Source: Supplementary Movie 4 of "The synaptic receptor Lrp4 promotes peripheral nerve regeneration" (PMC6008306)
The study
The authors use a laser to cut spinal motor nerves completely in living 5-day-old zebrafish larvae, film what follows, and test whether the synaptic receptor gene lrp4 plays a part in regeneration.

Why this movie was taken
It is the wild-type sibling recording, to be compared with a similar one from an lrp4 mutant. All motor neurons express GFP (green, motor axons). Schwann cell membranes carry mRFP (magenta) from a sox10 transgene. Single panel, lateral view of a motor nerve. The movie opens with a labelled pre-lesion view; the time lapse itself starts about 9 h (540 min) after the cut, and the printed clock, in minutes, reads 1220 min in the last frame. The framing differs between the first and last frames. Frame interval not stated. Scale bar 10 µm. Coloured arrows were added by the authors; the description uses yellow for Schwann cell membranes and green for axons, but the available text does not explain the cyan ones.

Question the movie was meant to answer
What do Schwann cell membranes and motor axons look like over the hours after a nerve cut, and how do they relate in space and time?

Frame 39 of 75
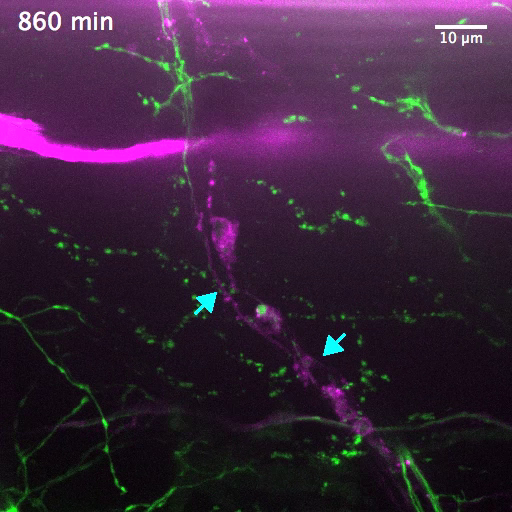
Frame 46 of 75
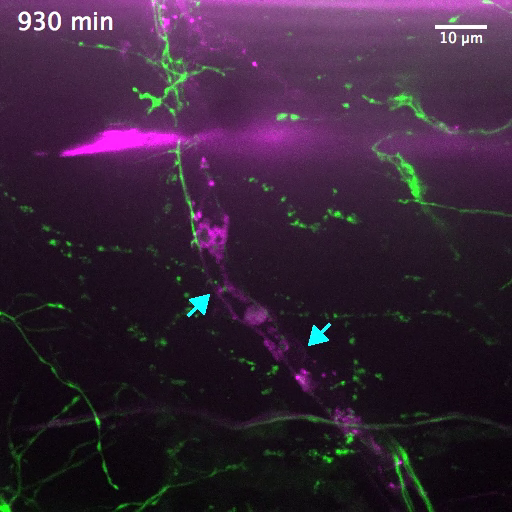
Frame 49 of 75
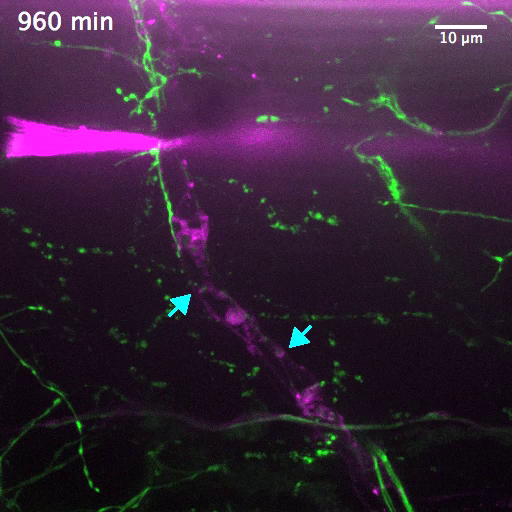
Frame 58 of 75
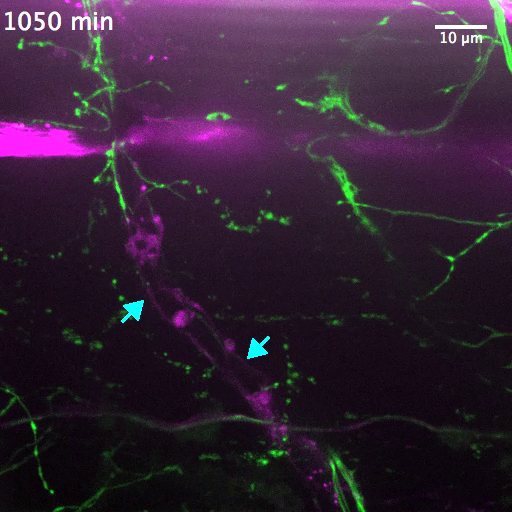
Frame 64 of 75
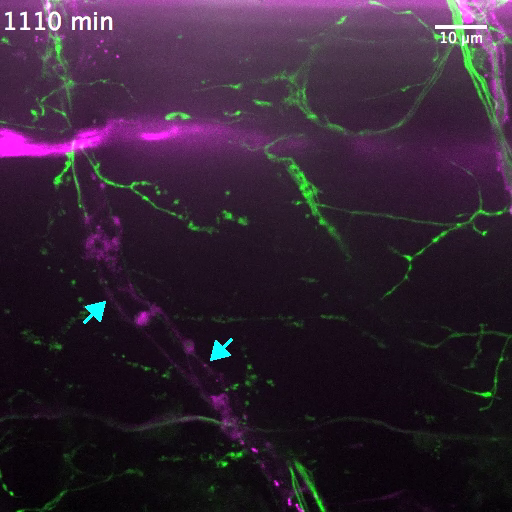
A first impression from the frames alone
Glia send a process back toward the stump, two axons later use it, and they part at an mRFP bead. Frames show the proximal Schwann cell forming a beaded mRFP process toward the stump by about 830-860 min. A thin GFP line is seen on it from about 940 min. From about 1030 min a second, brighter axon shares the first part and then turns off into muscle close to a bright mRFP bead, which sits at the bend in the last frames. The thin axon continues along the glia. The order (glial process, then axon, then divergence) suggests that Schwann cells can actively build a new bridge and that the bead marks a choice point, such as a branch site or a glial contact. That role is inference. One nerve in projection cannot show contact or cause.

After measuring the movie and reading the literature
Regrowing nerve fibre turns near an old branch
In one cut nerve, a regrowing fibre left a beaded strand of glia about one micrometre from a glial bead and close to where the nerve had branched before injury; whether the glia or the fibre came first there could not be resolved.

The needed tests of cause (ablation, depth, replicate labelled nerves) cannot be run on this movie, and the one other movie with a Schwann label shows no such split (0 of 1). What follows describes one nerve and one split.

After a motor nerve is cut, the denervated Schwann cells remain as a column along the old path. The first reader saw the uppermost cell send a beaded process toward the stump, two axons use it later, and the two part at a glial bead. The geometry is real. The order of events is not shown.

After removing drift and reframing, the strand, the GFP lines and the split are clear. The bead lies about 1 um from the bend. But a thick dorsal mRFP strand is already present at 540 min at the height of the later bead. It thins, and its visible tip recedes until 810 min. Then a second bead appears higher up, a gain of about 4.5 um that does favour a short glial re-extension. GFP appears beside it within one or two frames: contrasts of 7 (mRFP) and 5 (GFP) at 820 min, 23 and 9 at 840 min. Glia-then-axon is therefore unresolved at 10-min spacing. A thin side branch and the line below the bead are both visible by about 880-920 min, earlier than noted; at 1020-1040 min the side branch brightens sharply. Crosstalk is too small to make these lines. A small z shift at the f35 reframing is not excluded, though reference structures do not step.

The most useful view is the pre-lesion frame. A side branch left the nerve near this place before the cut. Rigid registration puts that node 2.6 um from the new bend; a correction extrapolated from the debris of the old branch reduces this to about 0.8 um. The new branch reaches the old terminal field, but its middle part leaves the debris line. My inference, at about 70%, is re-use of the old branch site. The bead may be only a landmark on surviving glia; its role is untested.

Fig. 3 of the source paper shows axons on Schwann tracks in what appears to be this nerve, without mention of bead or branch. Bridging glial processes, Schwann membranes at choice points and exits at original points are published in other zebrafish nerves. This is one more instance of a known kind.

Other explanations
1. Schwann cell actively builds a new bridge before axons (first reader). For: ~4.5 um dorsal gain of mRFP at f34-35, and steeper mRFP rise. Against: strand present at f7; GFP rises in the same segment within one or two 10-min frames. As the whole explanation ~10%; a short dorsal re-extension with or just before the axon ~45%.

2. The bead is a signalling choice point. For: ~1 um from the bend, and the upper bead moves down and merges with it at f61-68. Against: the old branch node already predicts the place; other beads (upper bead, cell corners) showed no exit. Untested as a cause; ~10%.

3. Chance or projection overlap of bead and bend. The strand is narrow and any axon leaving it must do so near some bead. One event, no baseline: ~30%.

4. The f35 bead comes from reframing or a z shift. For: reframing at f32 and f35. Against: contrast climbs over f35-41, references do not step. ~15%.

5. GFP on the strand is red bleed. Rejected for the offset line and side branch; a few units directly on beads may be bleed.

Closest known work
Nearest: PMC10464982 (opened), pectoral fin motor regeneration. Schwann membranes co-localise with a choice point where regenerating axons split; 94.4% of labelled axons return to their original muscle. What is left as new: only that one trunk motor axon left near its old branch site beside an mRFP bead.

PMC4457030 (opened): lateral line. Schwann cells extend processes that bridge the gap, and axons follow. This is the first reader's sequence, already published in a sensory nerve.

PMC4214607 (opened): distal Schwann cells extend exploratory processes before connection; axons pioneer the crossing from the proximal side.

PMC12848573 (opened): lateral line axons leave at original points, at a basement membrane gap and beside a col18a1a Schwann cell. Sensory nerve.

PMC6396928 (opened): same nerve type; Schwann morphology and growth cones; nothing on exit points in the passages read.

Rosenberg 2014, PMC4212066: not available, known by title only.

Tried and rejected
- Template matching of the pre-lesion branch over the whole image gave false matches (NCC 0.45 and 0.39). Replaced by the intact hook (NCC 0.85) and a restricted debris match (0.65), which agree within 4 px.
- Distal intact axons gave a poorer match (0.52) and a different shift, so deformation may be non-rigid.
- Strand-tip metric before ~f26: unreliable, saturated band.
- Segment B early red values reflect the Schwann cell body and were not used.
- Crosstalk and gross refocus were tested and do not explain the GFP lines.
- Not run: a chance baseline of bead-to-exit distances (one usable exit), depth, single-axon identity.

